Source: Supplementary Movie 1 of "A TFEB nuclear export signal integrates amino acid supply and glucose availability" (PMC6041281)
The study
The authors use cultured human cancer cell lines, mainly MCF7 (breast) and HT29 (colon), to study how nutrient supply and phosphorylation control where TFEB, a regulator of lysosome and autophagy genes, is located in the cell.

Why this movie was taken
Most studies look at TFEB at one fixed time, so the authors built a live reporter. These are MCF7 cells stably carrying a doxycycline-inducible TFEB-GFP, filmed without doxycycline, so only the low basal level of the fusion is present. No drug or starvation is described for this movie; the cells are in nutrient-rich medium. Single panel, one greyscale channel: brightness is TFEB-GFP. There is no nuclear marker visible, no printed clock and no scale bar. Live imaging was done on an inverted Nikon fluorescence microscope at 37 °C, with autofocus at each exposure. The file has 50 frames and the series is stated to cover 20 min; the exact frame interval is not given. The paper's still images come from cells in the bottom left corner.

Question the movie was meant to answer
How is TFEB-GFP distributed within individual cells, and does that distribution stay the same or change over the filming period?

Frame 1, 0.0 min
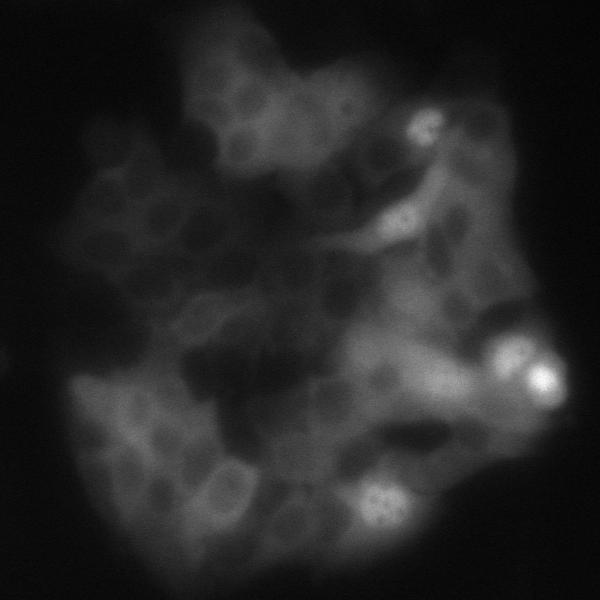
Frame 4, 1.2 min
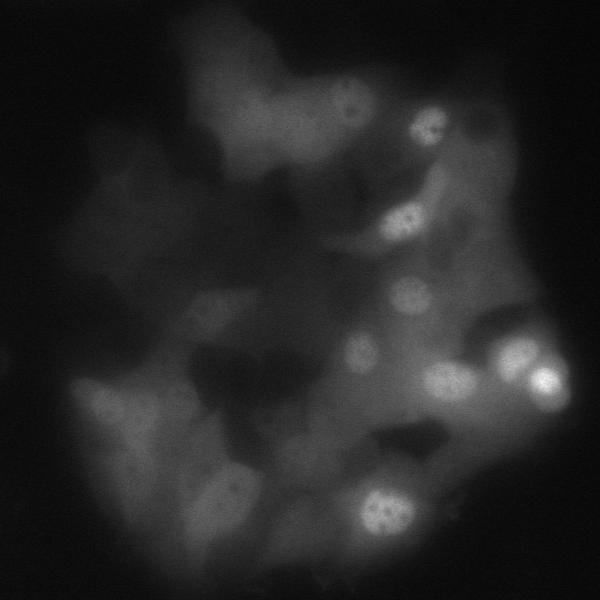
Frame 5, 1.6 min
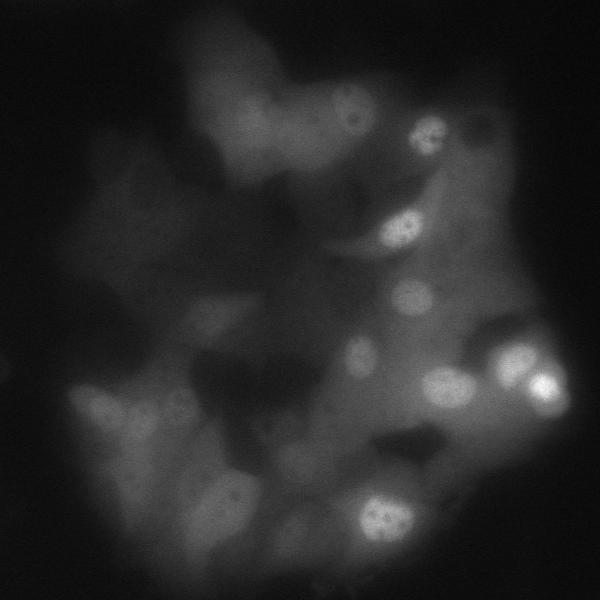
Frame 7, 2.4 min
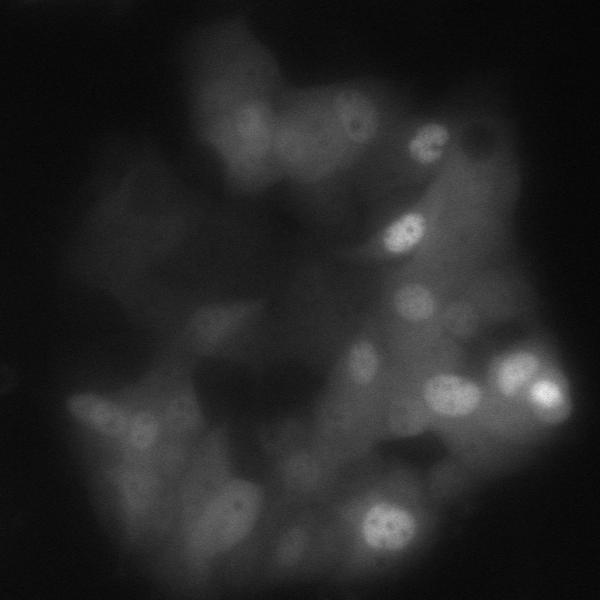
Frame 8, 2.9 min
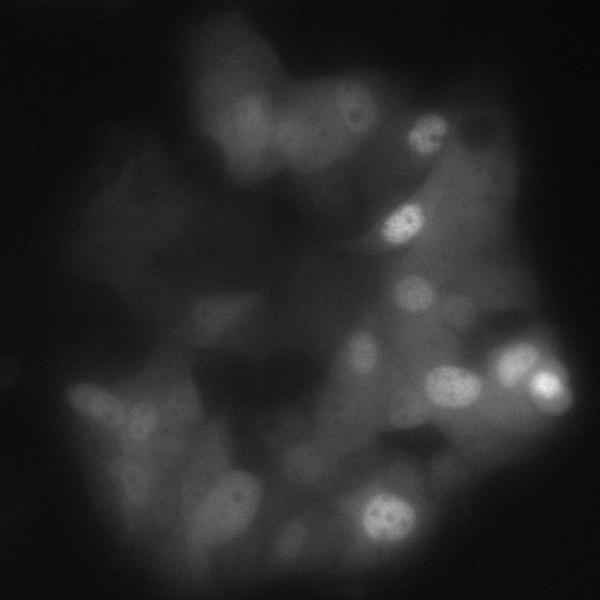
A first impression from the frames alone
Many cells import TFEB almost together, starting within the first minute of filming. Frames: dark nuclei are clear at 0.0 min. They are already fading at 0.4-0.8 min in cells that are far apart, and by 1.6-2.4 min many are at or above parity. Most weak cells then reverse. The movie contains only this one excursion, and it begins with the recording. Knowledge: TFEB can enter nuclei within minutes when its phosphorylation falls. Inference: independent spontaneous fluctuations should be out of phase in different cells, so onset locked to the start of acquisition suggests a shared trigger (excitation light, temperature, medium disturbance, or calcium/calcineurin or redox signalling) that then adapts. If light is the trigger, the reporter's own readout could perturb TFEB.

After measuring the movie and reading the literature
TFEB enters many nuclei together as filming starts
In one film of one colony of untreated breast cancer cells, the lysosome regulator TFEB rose in the nuclei of 20 of 22 hand-followed cells (beyond what control spots showed) within the first few frames and then left again, which suggests a shared trigger near the start of filming; what the trigger was is untested.

What cannot be tested comes first. This is one recording of one colony, with no unilluminated sister, light-dose series, GFP-only film or second movie. It can show what TFEB did, not what made it move.

TFEB is kept in the cytoplasm by phosphorylation and enters the nucleus when that is lost. The source paper says TFEB in 'some cells' enters and leaves over 20 min, presumably as nutrient supply varies within cells. That predicts cells out of phase.

The measured cells were largely in phase. I followed 22 nuclei by hand. By frame 3 all 22 had risen, 21 already at frame 2; 20 of 22 rose and returned beyond the largest control spot, and 14 of the 21 that began below parity reached it. Half-rise fell at frame 3.64 +/- 0.57, half-fall near frame 15. The typical later rise was 0.017 against 0.20 early. Five of seven already-bright nuclei rose then fell; two only declined.

The hand sample favours nuclei dark at the start or late on, so I also took 61 dark spots found only from late frames. Fifty were up at frame 3, but only 27 both rose and returned by more than 0.1, and ten fell; 7 of 60 random points passed. The wave is widespread, not shown to be universal.

Focus is the main complication. Colony edges soften and nuclei sharpen over the same frames, and three of four control spots rose by about 0.1, though they hardly returned. Matched blurring brings one or two nuclei to parity and is exceeded by all 22. Dark nucleoli appear inside nuclei that had been darker than cytoplasm. So TFEB movement is real, and focus inflates its size.

The clock is doubtful: the panel labelled 10 min resembles frames 6-8, 2-3 min on a uniform clock. 'First minute' should read 'first one or two frame intervals'.

A shared trigger near the first frame is the best reading, about 0.75. Light is one candidate: it moves yeast Msn2 through H2O2, and oxidants move TFEB through lysosomal calcium and calcineurin. Handling or thermal disturbance is almost as likely; the stage drifted at frames 4-9, despite a stated 1 h acclimation. Some bright nuclei were above their final level at frame 1, so onset may precede filming.

The paper reports the rise and return; counts, common onset and the tie to the start are not in its text or in Figs 1, 2, 6 and 8. A delayed-start film beside fixed unilluminated wells would decide.

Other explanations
1. Focus change as main cause, about 0.1. For: edges and nuclear texture change in the same frames; 3 of 4 control spots rise about 0.1. Against: blur null exceeded in 22 of 22; 14 of 21 reverse contrast, nucleoli visible; control spots return little; the top nucleus sharpens while its ratio falls. Autofocus may follow the signal, so cause and effect are not separable.
2. Independent nutrient-driven fluctuations (the authors' reading), about 0.05. For: continuous shuttling in fed cells. Against: common onset and no later excursion.
3. A spontaneous wave shared by neighbouring cells that happened to coincide with the start, about 0.1. For: a single recording cannot exclude it. Against: needs coincidence.
4. Handling, mechanical, thermal or medium disturbance as the shared trigger, about 0.3. For: drift and a 20-pixel jump. Against: the rise precedes them, and Methods state 1 h acclimation.
5. Bleaching or scaling: rejected. The ratio is local and returns; field total falls only about 7%.

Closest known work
Nearest opened: PMC6041281 (source, passages read): same movie, reports rise and return in 'some cells'. Left as new: the count, the common onset and the tie to the first frames.
PMC6098152 (passages read): TFEB-GFP shuttles in fed HeLa cells; nuclear-to-cytosol return within 20 min of refeeding; 70 and 216 s export constants. Differs: deliberate nutrient or drug change; no start-of-imaging transient in passages read.
PMC5376668 (passages read): blue light moves yeast Msn2 in and out of the nucleus through H2O2. Same kind of imaging-driven relocation; differs in organism, factor, about 20 min lag and repeated pulses.
PMC4931332 (passages read): ROS activates TFEB through TRPML1, calcium and calcineurin. Possible route; CCCP for 1 h, not light.
PMC4896000 (passages read): TFEB activation of limited duration, HeLa and MCF7; fixed samples over hours.
PMC8718804 and PMC5369955: title and abstract only; blue light and motility, H2O2 and TFEB.

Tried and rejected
- Defocus as the whole cause: blur null gives 1-2 of 22 at parity; kept as a contributor of about 0.1, because 3 of 4 control spots also rise.
- Stage jump as cause: rise begins earlier, no step at frames 8-9.
- Bleaching, flicker, scaling: ratio returns while the flicker continues.
- Selection bias of hand-placed nuclei: tested with 61 automatic spots and 60 random points; effect persists but weaker (27 of 61 vs 7 of 60).
- Purely common waveform: half-fall spread 2.49 frames exceeds the simulated 97.5% limit of 2.25, a modest margin; tracking error not modelled.
- Real frame interval from motion: more movement per frame early (1.3 vs 0.26-0.63 px) but confounded by drift and focus, unresolved. Three-frame grouping of exit steps inconclusive.
- Fig. 1b matched to frames by eye only.

